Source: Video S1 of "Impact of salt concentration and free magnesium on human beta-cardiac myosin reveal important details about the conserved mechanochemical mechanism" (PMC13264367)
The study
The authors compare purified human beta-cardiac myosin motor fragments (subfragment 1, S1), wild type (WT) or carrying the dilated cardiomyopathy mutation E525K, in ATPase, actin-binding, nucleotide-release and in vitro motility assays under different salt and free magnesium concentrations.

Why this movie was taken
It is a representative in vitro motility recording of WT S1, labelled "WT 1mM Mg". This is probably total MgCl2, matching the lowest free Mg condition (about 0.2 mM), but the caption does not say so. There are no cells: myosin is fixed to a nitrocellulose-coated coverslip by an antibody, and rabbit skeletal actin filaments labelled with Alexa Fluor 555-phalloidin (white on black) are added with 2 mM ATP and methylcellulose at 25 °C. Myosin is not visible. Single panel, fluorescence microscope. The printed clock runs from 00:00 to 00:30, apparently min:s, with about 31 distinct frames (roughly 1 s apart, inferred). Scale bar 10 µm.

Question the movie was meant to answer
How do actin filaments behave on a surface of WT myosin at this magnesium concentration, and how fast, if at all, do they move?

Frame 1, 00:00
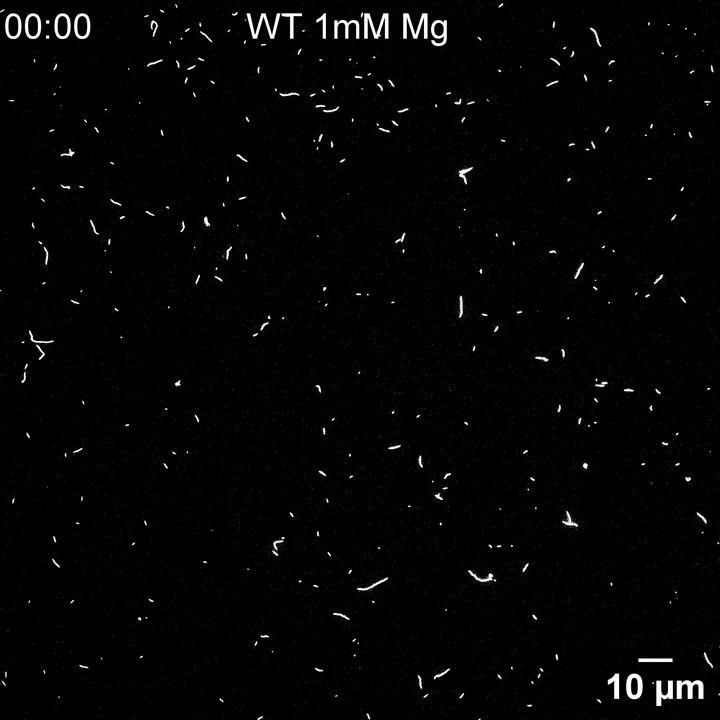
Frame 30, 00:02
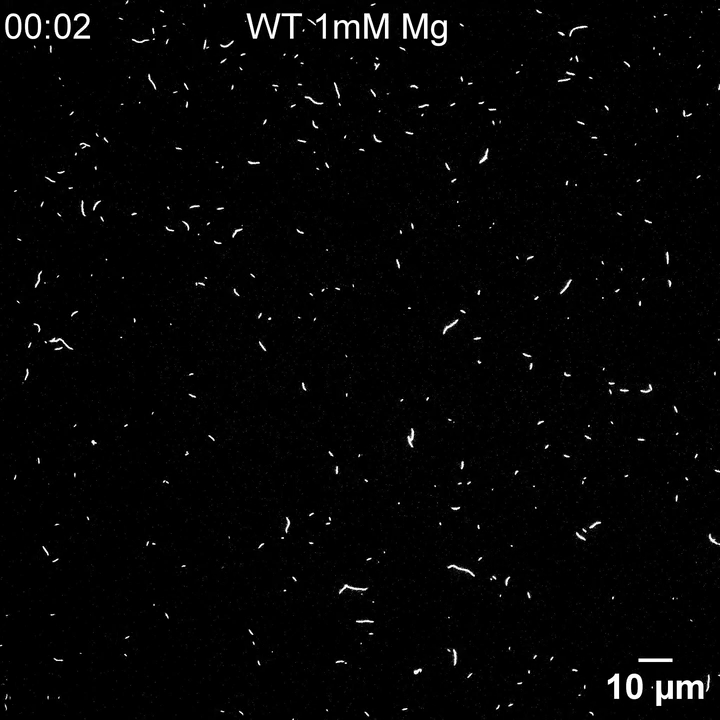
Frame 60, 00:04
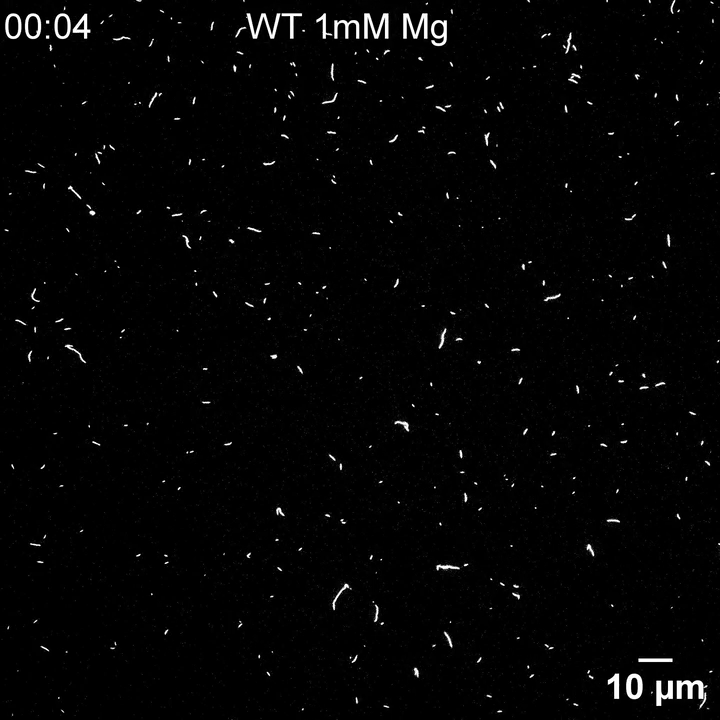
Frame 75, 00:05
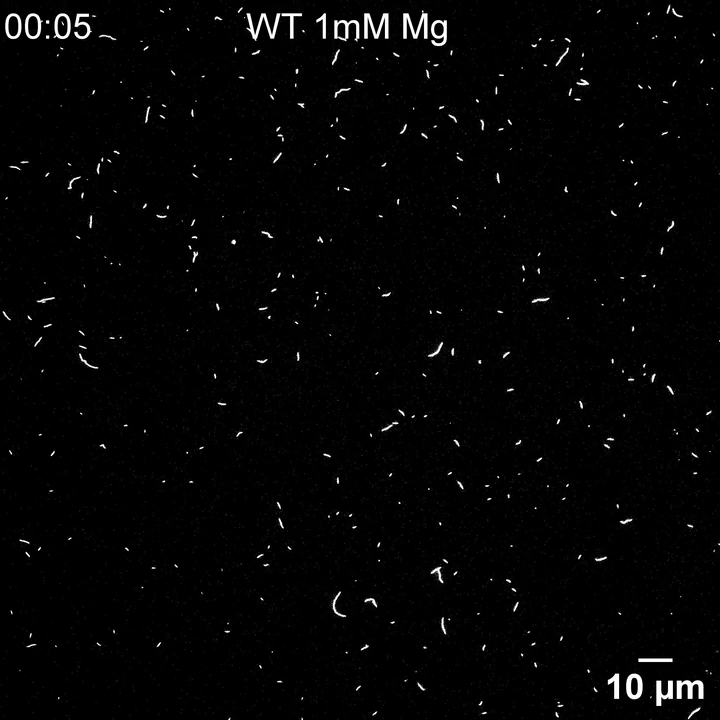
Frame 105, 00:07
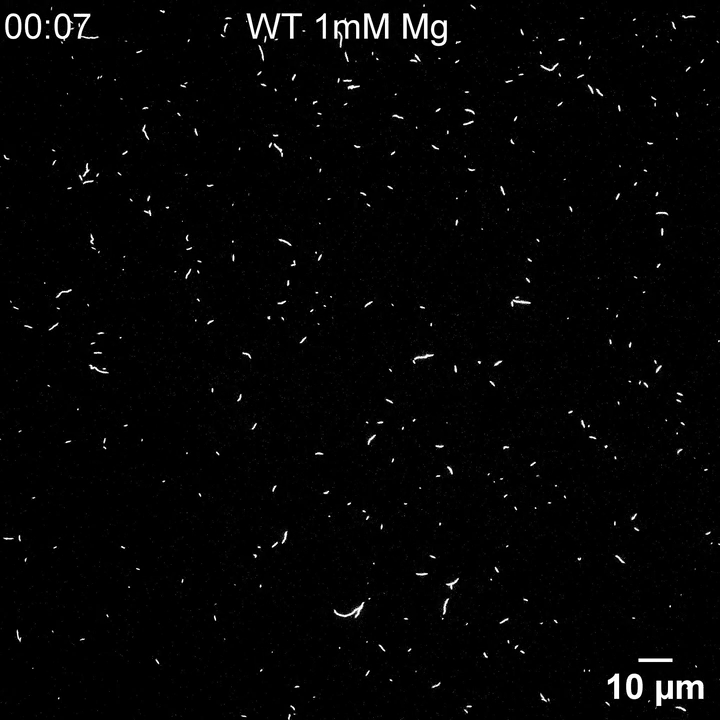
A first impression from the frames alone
The gliding speed implies that heads stay bound for only about 2 ms, which may be too short for ordinary ADP release. Seen: cycle-averaged speed is about 3.1–3.5 µm/s, against 1.4–1.6 µm/s reported for similar fragments (PMC5220080, PMC9691020) and about 0.4–0.5 µm/s in the companion 10 mM Mg movie. Established idea: if detachment limits speed, speed is roughly working stroke divided by attached time. With an assumed 5–8 nm stroke, attached time is about 1.5–2.5 ms, or several hundred detachments per second. From general knowledge, ADP release from cardiac actomyosin in solution is usually well below this. Inference: low free magnesium may greatly speed release, other heads may strain bound heads into releasing early, or the simple model fails. If 1 mM is total magnesium, the 2 mM ATP exceeds it, so magnesium-free ATP could also take part in detachment.

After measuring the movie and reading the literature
Fast actin gliding matches measured ADP release
Actin slides over heart myosin at about 2.9 µm/s in this low-magnesium movie, and the paper's own measurement of ADP leaving the same myosin (about 580 per second) is fast enough to account for most of that speed, although the movie itself cannot show what sets the speed.

The first reader asked whether filaments here slide too fast for myosin heads to let go by ordinary ADP release. The movie cannot settle the cause: it shows speed, not attached time, stroke or nucleotide. What follows combines measured speed with the paper's solution kinetics.

The fast sliding is real. In 305 tracks the median is 2.89 µm/s. Only 82 of 305 reach 3.1 µm/s, so the claimed average of 3.1-3.5 is somewhat high. The tracker recovers known synthetic speeds, and finds no tracks when this movie's frames are shuffled, but it follows only 49% of the detections. Clock and scale bar are regular. The other three movies give 3.5 (E525K, 1 mM Mg), 0.42 (WT, 10 mM) and 1.0 µm/s (E525K, 10 mM), close to Table S6, though E525K values drop with tighter linking.

A 5-8 nm stroke then implies 1.7-2.8 ms attached. The same paper measured ADP leaving this protein on actin at 583±80 per second in 0.2 mM free magnesium (Fig. 7, Table S7). Speed over that rate is 5.1±1.6 nm, close to a 4.8 nm trap stroke. An earlier study of this fragment gives a similar ratio at half the speed. The simplest inference is that low magnesium and salt speed release, and speed follows.

Some evidence goes the other way. Adding a published ATP-induced detachment step raises the needed stroke to about 7.5 nm, leaving up to 1.5-fold unexplained; 273 of 305 tracks then exceed the 4.8 nm prediction. Pyrene-actin studies elsewhere report 69-84 per second, and there gliding does seem to outrun release. Longer filaments move faster here (rho up to 0.30), hinting at some attachment limit. My equilibrium estimate also suggests the quoted free-magnesium values fit 1 mM ATP better than the stated 2 mM.

The larger mismatch in the data is elsewhere. Between 0.2 and 8.7 mM magnesium, WT speed falls 7.7-fold while ADP release falls 1.8-fold; in E525K the falls are about 3.5 and 3.0. Speed per release falls 4.3-fold in WT and 1.2-fold in E525K. WT gliding may become attachment-limited or dragged at high magnesium. The authors raise attachment limitation for E525K at low magnesium. Three preparations, p=0.057 for normalised speed, and a weak length-speed link in the WT 10 mM movie keep this a lead. The finding as handed in is largely answered by the source paper.

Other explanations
1. Scale or clock error, about 5%: even frames, identical bars and four movies agreeing with Table S6 argue against it; raw metadata unavailable, and a shared calibration error would pass.
2. Strain from neighbouring heads forces early release, about 30% as a contributor: not needed with 583 /s and a 5-8 nm stroke, but needed if mant-ADP overstates natural release or if ATP binding adds about 0.8 ms. Two papers using pyrene-actin report 69-73 /s with gliding of 1.46-1.6 µm/s, about 20-23 nm per release, so the excess is already in print as numbers. Load-dependent data would be needed; cannot be run here.
3. Magnesium-free ATP takes part, about 10%: with 2 mM ATP and 1 mM MgCl2, about 1 mM of ATP lacks Mg. With assumed dissociation constants the paper's free-Mg series (0.2, 1.0, 2.9, 4.8, 6.7, 8.7) fits 1 mM ATP better (0.23, 1.03, 2.93, 4.87, 6.82, 8.78) than 2 mM (0.06, 0.33, 2.0, 3.9, 5.9, 7.8) (inference). No pixel evidence.
4. Attachment-limited gliding, where stroke over attached time fails, about 20% as a contributor here: longer filaments do go faster in WT 1 mM (rho 0.13-0.30, p 0.04 to 2.8e-11), which points this way, but speed plateaus near 2.9-3.0 µm/s above 2.5 µm. Head-density titration is absent.

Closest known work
Nearest: the source, PMC13264367 (opened): same protein, temperature and Mg series for both speed and ADP release; it answers the question. Left as new: only the explicit division of its speed by its release rate.
PMC5220080 (opened): beta-cardiac S1, 1398 nm/s, about 209-229 /s by mant-ADP, 1 mM MgCl2 but low salt; same Vmax = step / attached time logic.
PMC9691020 (opened): WT S1 1591 nm/s, quoted from Tang 2021; no Mg series in the passages read.
PMC12772213 and PMC7895523 (opened): beta-cardiac HMM, 1.46-1.6 µm/s with 69-73 /s; a larger mismatch than here, different assay.
PMC3375423 (opened): human beta-S1 about 84 /s at 20 °C, 5 mM Mg; the kind of slow value the first reader had in mind.
PMC3662761 (opened): free Mg slows Dictyostelium myosin-5b gliding 2.5-fold, explained by ADP release; different class.
PMC8560993 (opened): mixed attachment and detachment control of gliding.

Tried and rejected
Scale and frame-timing artefact: not supported. Chance linking: excluded for both 1 mM movies; 2 false tracks in E525K 10 mM and 41 in WT 10 mM. Tracker bias: synthetic speeds recovered, but half the real detections are untracked. Gate truncation: none for WT 1 mM at 16-24 px; it does bias both E525K movies. Stop-go behaviour: step CV 0.24 in WT 1 mM and 0.43-0.46 in WT 10 mM, but localisation noise inflates the slow case; no conclusion. A search for a paper devoted to cardiac gliding outrunning ADP release found none, in open literature only. Not runnable: raw metadata, Mg titration at constant MgATP, head-density series.

